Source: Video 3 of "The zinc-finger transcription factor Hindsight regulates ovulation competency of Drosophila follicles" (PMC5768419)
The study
The authors deplete the transcription factor Hindsight (Hnt) by RNAi in the follicle cells of mature (stage-14) Drosophila egg chambers, each an oocyte surrounded by a layer of somatic follicle cells. They test egg laying and, in isolated egg chambers, responses to octopamine or to the calcium ionophore ionomycin.

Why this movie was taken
It is one of a set comparing control follicles with two hnt RNAi lines under either stimulus. Here several isolated egg chambers carry the second RNAi line (hntRNAi2) and the calcium sensor GCaMP5G, both driven in follicle cells by the late stage-14 driver FC2 (47A04-Gal4). Greyscale signal is GCaMP5G, brighter when intracellular calcium rises. Single panel, Zeiss Axio Zoom microscope. The methods say ionomycin (final 5 µM) was added after frame five and give 0.2 frames per second; the printed clock runs from 00:00 to 37:25 (presumably min:s) over 272 frames, about 8.3 s per frame, so the exact interval is unsure. No scale bar.

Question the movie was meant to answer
Does follicle-cell calcium signal change after ionomycin is added to hntRNAi2 egg chambers, and if so when and where?

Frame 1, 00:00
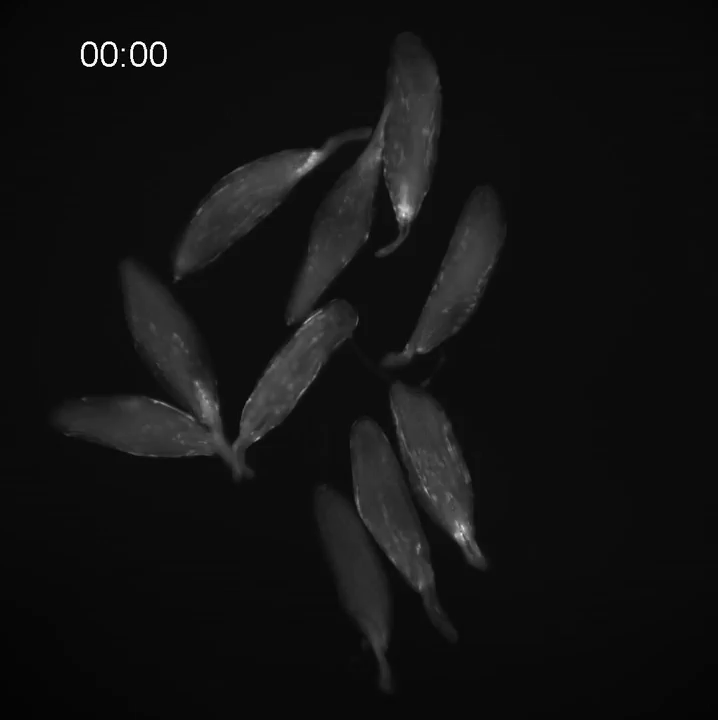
Ten mature egg chambers lie isolated in medium, each an oocyte in its eggshell wrapped by a thin somatic follicle-cell layer. The narrow tail on most is probably the anterior end, where the dorsal appendages extend; the opposite, blunter end is posterior.

In normal ovulation, as known from other work, octopamine from nerves activates the receptor Oamb on mature follicle cells and raises their calcium. This activates the protease Mmp2, which is enriched in posterior follicle cells. The layer breaks there, and the oocyte leaves as the follicle cells slide back toward the anterior. Here those cells carry hnt RNAi. Ionomycin carries calcium across membranes without needing Oamb, so it tests whether the cells can still show a calcium rise, and rupture after it, when the receptor step is bypassed.

The chambers are now at rest, before ionomycin. GCaMP5G is low over most of each layer, with scattered brighter flecks and edges, and in several chambers a strong patch at the base of the appendages. That patch could be higher resting calcium, but more sensor or a thicker, folded layer would look the same in one frame. One of the lower chambers is dimmer than the rest, perhaps from weaker driver activity. No chamber shows obvious rupture, though autofluorescence from yolk and shell could hide small gaps.

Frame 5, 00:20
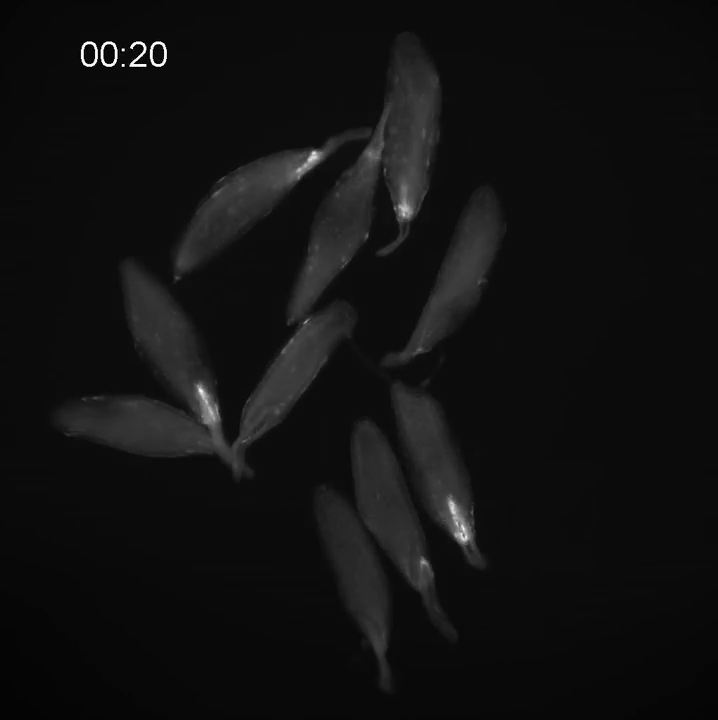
The follicle cells are settling to a quieter calcium baseline before ionomycin, which by the methods has not yet been added. Over 20 seconds the scattered GCaMP5G flecks fade across most chambers, strongly along the chamber with the brightest appendage base, suggesting that many were brief calcium rises in single cells or small groups. Handling or the onset of illumination may have provoked them. Bleaching alone does not fit, because GCaMP5G brightens at the appendage base in that chamber and in one across the group, spreading a short way along the body.

That opposite change makes a local calcium rise likely at those two bases, so the patch is not only extra sensor or a fold, though a small focus shift could contribute. The dim chamber stays flat. No outline changes and no layer slides back, but the central chamber's blunt end is darker behind a slight step, so a gap already present there cannot be excluded. Anterior activity before the drug must be subtracted from any later response.

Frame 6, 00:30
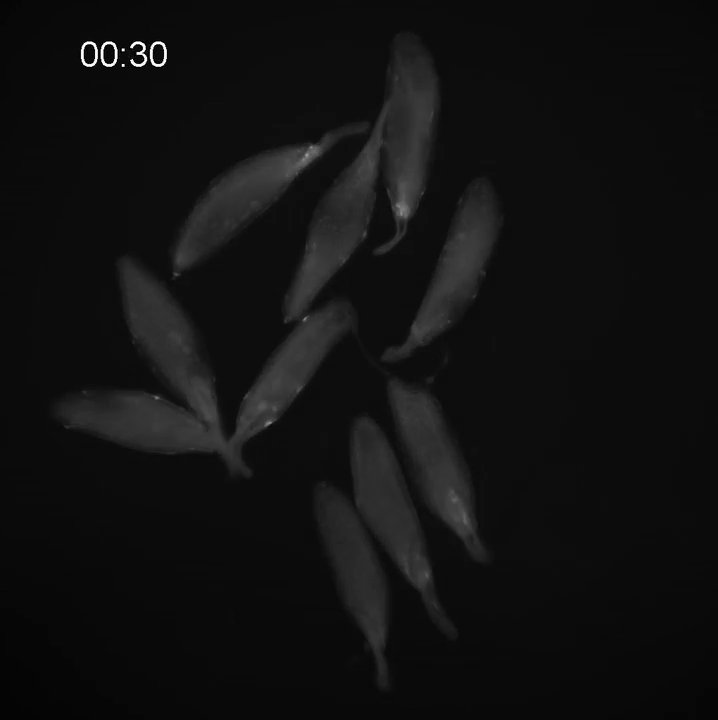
The follicle cells show no tissue-wide calcium response. Instead, the anterior activity subsides: between 00:20 and 00:30 GCaMP5G falls sharply at the two appendage bases that had just brightened, almost vanishing in one and leaving a few flecks in the other. This fits a short calcium transient being cleared, probably by pumping out of the cytosol or into the ER, and supports reading those patches as mostly calcium rather than extra sensor.

The chambers also shift together in one step, after four intervals in which they lay still, and the printed interval lengthens from about 5 to about 8 seconds here. That is what a short pause to add ionomycin after frame five would leave, so the drug probably enters now, although the liquid itself is not visible. The disturbance could change focus a little, but both bases stay in view as they dim. The central chamber gains a small bright spot near its anterior end, too local to count as a drug response. No layer visibly slides back or newly ruptures.

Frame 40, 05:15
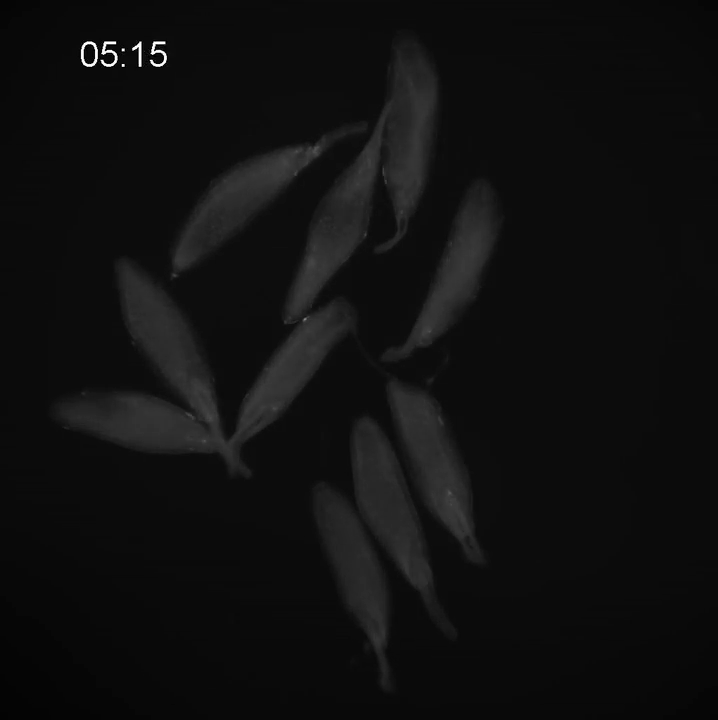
The follicle cells still mount only local, self-limiting calcium rises, nearly five minutes after ionomycin was probably added. The strongest lit the appendage base of the inner of the two chambers at the outer edge of the group by 01:20. It then shrank toward the anterior tip, remained visible at 03:40 and had largely gone by 04:25, outlasting the earlier brief fades. Around 02:00 the central chamber flashed along one flank near its blunt end. Around 04:25 the anterior ends of the two chambers touching the first one lit in streaks, but so did the anterior ends of two chambers that do not touch it, and by 04:50 even the dim chamber's appendage base flickered. This spread argues against a signal passed only by contact; anterior cells that each fire easily are a simpler guess.

By 05:15 these rises have reversed, so the cells can evidently still clear calcium. GCaMP5G is now dimmer than at 00:30 in nearly every layer, from calcium clearance, bleaching or both. A sustained ionophore response should brighten whole layers, so the drug has probably not yet taken effect, perhaps because it reaches or enters the cells slowly. No layer visibly ruptures or slides back.

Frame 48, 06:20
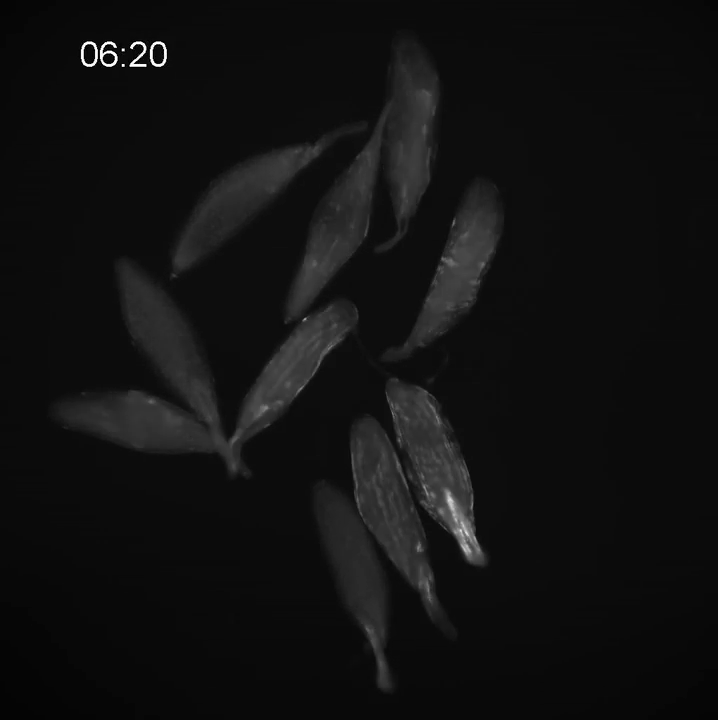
The follicle cells now begin a tissue-wide calcium rise, the first change that looks like a response to ionomycin. Layers stay quiet until 05:45. By 05:55 the appendage end of the chamber joined to the central one by a thin strand lights up, and by 06:05 GCaMP5G is high along its whole body, strongest anteriorly. Its lower neighbour and the separate chamber across the gap brighten by 06:10, followed by the central chamber and, more weakly, the two above it by 06:20. The outer chambers lag, and the dim one brightens only at its appendage base.

This order suggests drug arriving from one side, though differing sensitivity could contribute. The wait of more than five minutes is not peculiar to these cells: in the companion control movie, whole-layer rises under ionomycin begin only around 07:35, also chamber by chamber. The hnt-depleted cells can therefore raise calcium with Oamb bypassed, probably by entry across the membrane plus store release. The lengthwise streaks and scalloped edges may be unevenly loaded cells or a layer wrinkling as it contracts. No layer visibly ruptures or retracts yet.

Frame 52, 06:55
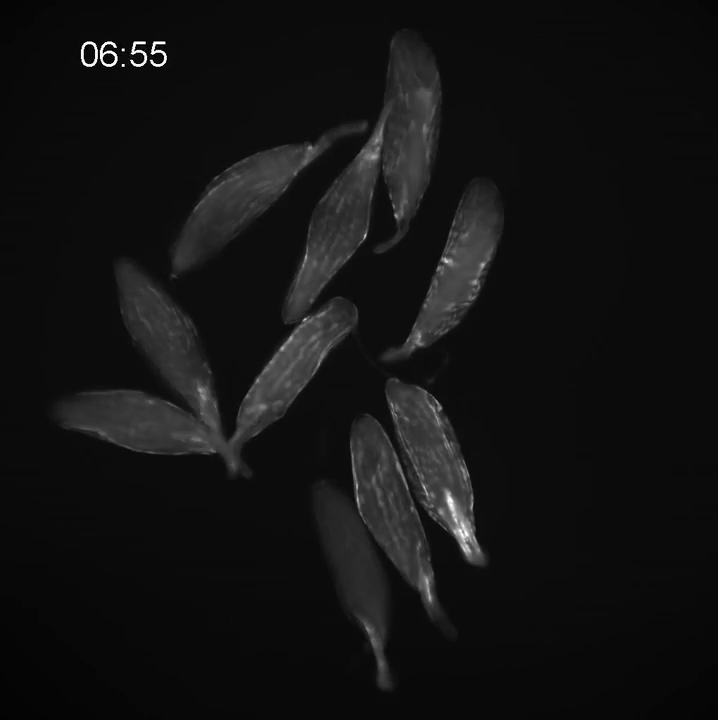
The calcium rise now reaches the follicle cells that had lagged, so all ten chambers respond somewhere, nine of them along the whole body. The chamber above the central one gains GCaMP5G along its flanks and appendage base from 06:30. The two outer chambers light in patches from 06:30 to 06:35, then more evenly, and the one farthest from the first responders stays nearly flat until 06:45. This sequence strengthens the idea of ionomycin spreading across the group. Early responders stay bright, as expected if calcium entry keeps pace with pumping. A flare at the central chamber's anterior end, gone by 06:45, is a local transient on top.

The dim chamber brightens steadily at its appendage base, in step with its neighbours, while its smooth body stays flat. Its anterior cells therefore carry working sensor. The body may have lost its layer or had it pulled forward before the movie, although weak sensor there is also possible.

The central chamber's rounded blunt end is dimmer than its flanks, yet it too gains signal and a thin bright rim. Responding cells therefore probably still cover it, which argues against a gap there.

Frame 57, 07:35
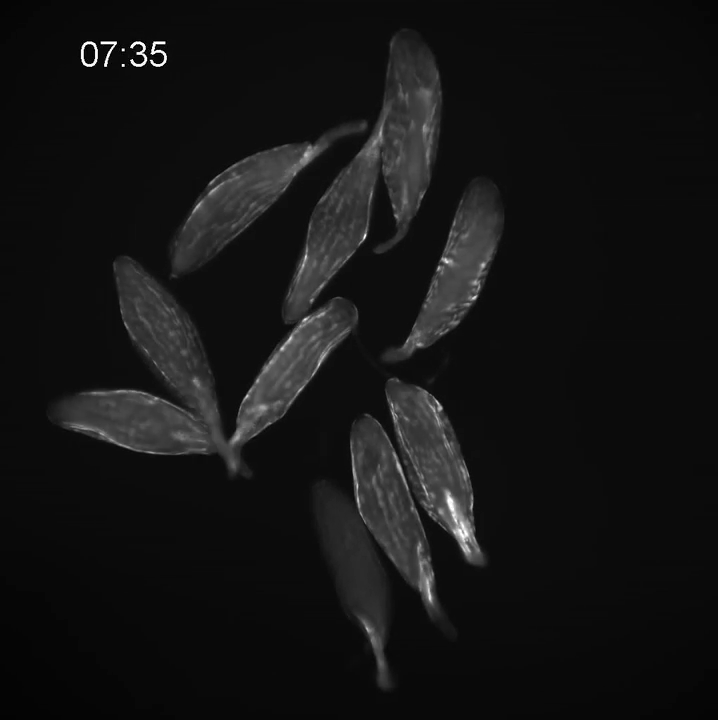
The late-responding follicle cells are catching up, while several early responders approach a plateau. In the three outer chambers farthest from the first responders, GCaMP5G climbs gradually until 07:35. The signal spreads along the flanks and body as fine lengthwise streaks and reaches the posterior ends, which were still dim at 06:55. The first responder barely changes, but its lower neighbour and the central chamber still gain, mainly at their appendage bases. This fits ionophore-driven calcium entry settling near a balance with pumping at a different time in each layer, although sensor saturation could also flatten the signal.

In the inner of the paired outer chambers, the bright appendage base fades by about 07:10 as the body brightens, so a local anterior transient probably ended beneath the slower rise. The streaks sharpen as calcium rises, and the topmost chamber's flank looks more ridged, perhaps from cell contraction, but uneven sensor signal could look the same. The dim chamber's body remains flat while its base keeps brightening. No follicle layer visibly breaks or slides toward the anterior, so the calcium rise has not yet led to rupture.

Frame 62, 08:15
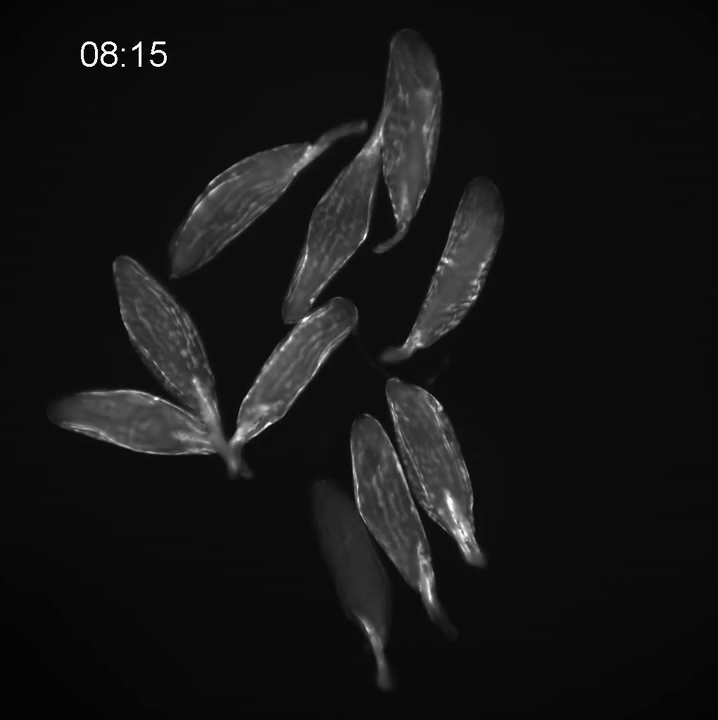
The follicle cells are completing their calcium rise, with the clearest gains now at the anterior ends. In the inner of the paired outer chambers GCaMP5G returns at the appendage base by 07:50, strengthens by 08:00 and persists to 08:15, while the streaks along its body and flank brighten. Its partner's anterior end gains about as much, by roughly 40 percent, and the central chamber's base by about a third, so that early responder has not yet levelled off. Only the first responder, beyond the thin strand, holds a true plateau. The upper outer chamber's flank gains a little.

The inner chamber's base faded around 07:10, so its cells had apparently cleared an earlier transient and then risen again. Continued ionophore entry, perhaps with renewed store release, could explain this. Anterior layers may gain more signal because the cells are thicker or crowded there, not only because calcium is higher.

The dim chamber's body stays flat. The layers keep their outlines and none visibly opens or retracts, about two minutes after the first tissue-wide rises, too early to call rupture blocked.

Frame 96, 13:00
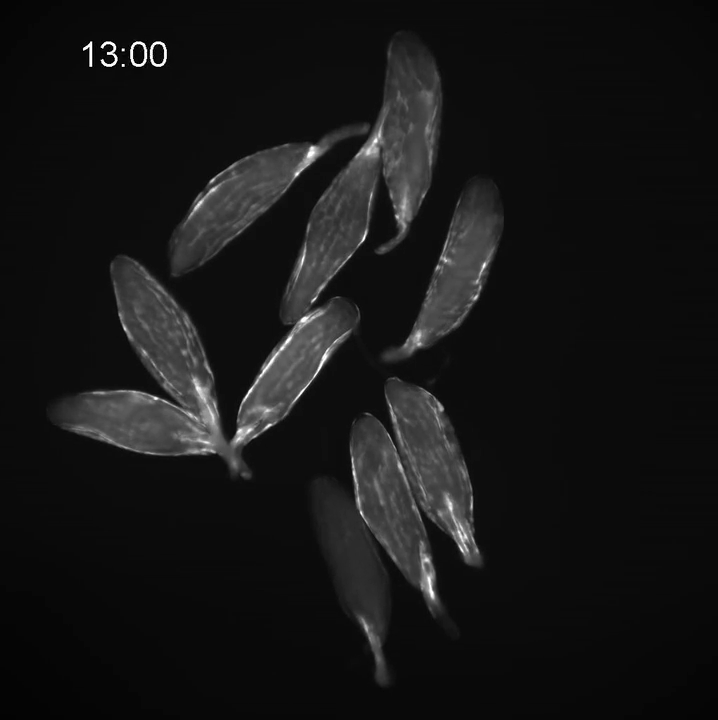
The follicle cells hold their raised calcium for nearly five more minutes, with layers peaking at different times. The central chamber still gains: GCaMP5G rises along its body, and by 12:10 a nearly continuous bright line marks one flank. Entry there probably still outpaces clearance, though a contracting layer thickening at the edge could add to the signal. The separate chamber across the gap and the topmost one barely change, apart from slightly softer streaks.

The appendage base of the inner paired outer chamber brightens further by 09:05, peaks between about 10:30 and 11:30, then dims slightly by 13:00. The first responder's base dims by about as much over the same minutes. The second rise at the inner base was therefore not a separate transient but part of the sustained response, whose anterior signal starts to ease in more than one chamber. Calcium clearance or sensor bleaching could both cause this.

The dim chamber's body stays flat. The dimmer blunt end of the central chamber does not change its extent, and no layer opens or retracts, about seven minutes into the tissue-wide response. Rupture in cultured follicles can take longer, so its absence remains inconclusive.

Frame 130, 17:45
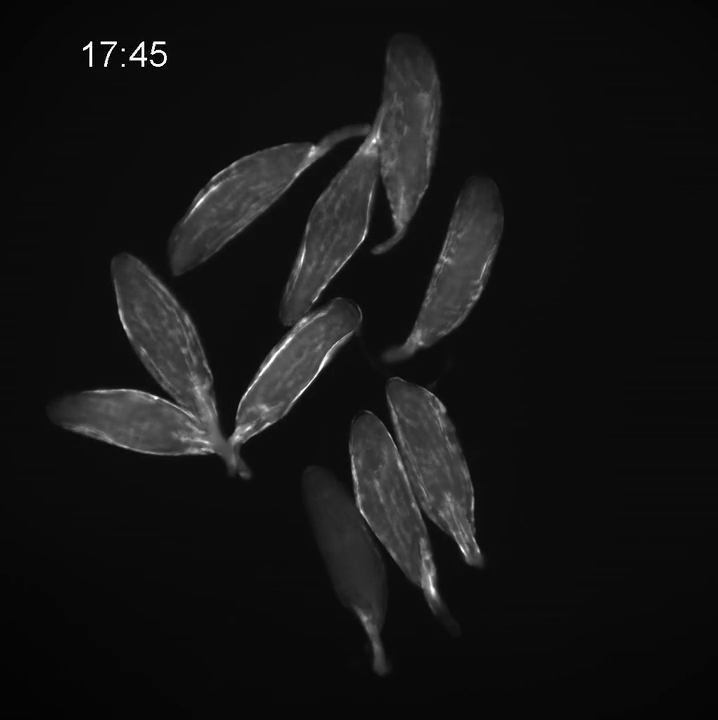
The follicle cells are in a slow, partial decline from their calcium plateau, clearest at the two ends of the layer. GCaMP5G fades gradually at the appendage bases of the inner paired outer chamber, the topmost chamber and the first responder across the strand, with no new transient or wave. The posterior end of the last chamber to respond also fades: it has lost nearly half of its drug-evoked rise, while the middle of that layer has hardly changed. Bleaching alone fits poorly with such local loss. Calcium entry weakening against continued pumping could explain it, and so could posterior cells thinning or leaving.

The central chamber's flanks stay strongly lit. In the lower neighbour of the first responder, a rounded darker patch near the posterior end, present since the rise, becomes somewhat easier to see. It may be a group of cells with lower calcium or a thin place in the layer, but its edge does not spread like a rupture.

The dim chamber only drifts, its body still flat. More than eleven minutes into the tissue-wide rise, no layer has visibly opened or slid anteriorly, so raised calcium has not been sufficient for visible rupture so far.

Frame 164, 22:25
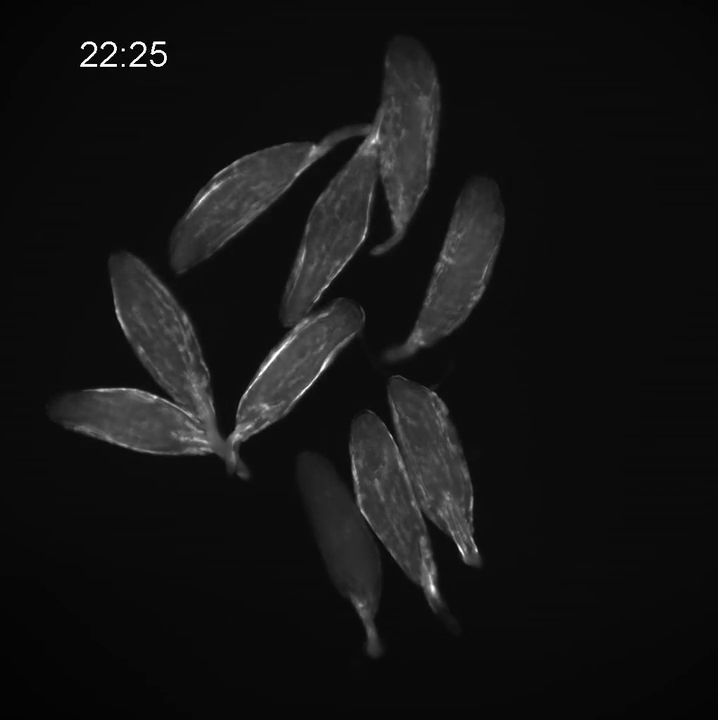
The follicle cells continue their slow decline from the calcium plateau, and it now includes the layer that had held out. GCaMP5G softens along the central chamber's flanks, as well as modestly over the upper chambers and the appendage bases, without any new wave or local transient. The loss is strongest at some posterior ends. In the topmost chamber and the last one to respond, most of the rise there has gone, and in the latter a smooth, darker area with a visible edge replaces the streaks, while both mid-bodies keep about three quarters of theirs. Bleaching may contribute everywhere, but it would not pick out these ends; local calcium clearance or thinning of the layer would. Neighbouring streaks keep their places, so nothing is sliding yet.

In the lower neighbour of the first responder, the rounded darker patch near the posterior end keeps its size, which argues against a tear that is opening. The dim chamber drifts as a whole, its body still flat. No layer visibly breaks or slides anteriorly, about sixteen minutes into the tissue-wide rise. This does not yet suggest a block: in the companion control movie, only one of about a dozen chambers has ruptured by this time.

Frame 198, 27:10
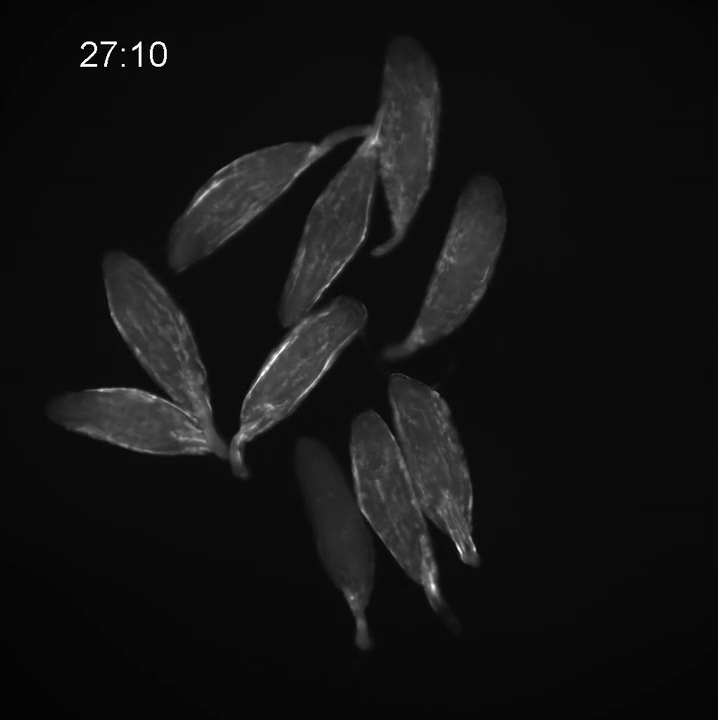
The follicle cells stay in the same slow decline, with no new calcium wave or transient. GCaMP5G softens a little more over the upper chambers and the separate chamber across the gap, while the central chamber's flanks and the appendage bases of the lower pair remain among the brightest regions. At the posterior ends of the topmost chamber and the last one to respond, the signal is now back near its level before the drug response, although their mid-bodies keep about two thirds of their rise. Posterior cells may be clearing calcium sooner, or may be thinning or lost. In normal ovulation, as known from other work, posterior cells are trimmed before the layer moves (PMC4608792), but trimming is not resolved here.

The central chamber and its two outer neighbours drift slightly apart at their anterior ends, and the dim chamber moves as a whole. These look like passive shifts, because each layer travels with its oocyte rather than sliding over it. In the lower neighbour of the first responder, the rounded patch does not enlarge, which again argues against an opening tear. About 21 minutes into the tissue-wide rise, no layer visibly retracts.

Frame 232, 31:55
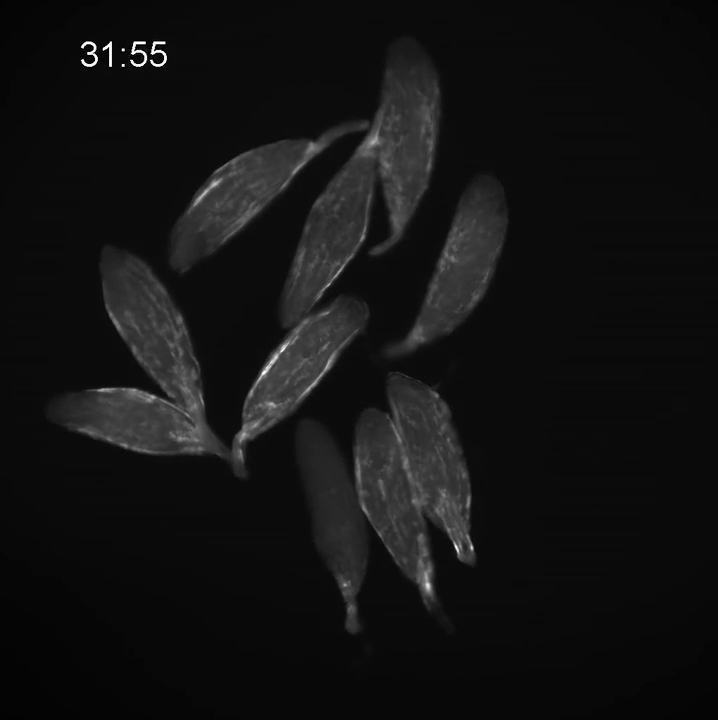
The follicle layer begins to slide in one responder, with no new calcium wave before it. In the upper of the central chamber's two outer neighbours, the dim posterior tip lengthens from about 30:00, and the streaks move away from the tip, until roughly a seventh of the chamber's length is dim at 31:55. This looks like the slow start of rupture, about 24 minutes after its calcium rise. Posterior breakdown by Mmp2 would fit, but the protease is not shown. Elsewhere GCaMP5G softens only slightly and the central chamber's lit flank keeps its place.

In the first responder's lower neighbour the bright rim at the posterior tip fades, which could be another layer weakening there; the rounded patch does not enlarge. The lower pair press closer together, and the dim chamber drifts as a whole, both passively.

The dim chamber's appendage base has become a short, granular collar beneath a smooth, streak-free body. This favours a layer already lost or pulled forward before the movie, with a remnant anteriorly. Weak sensor over the body remains possible, so the chamber should not count as a calcium non-responder.

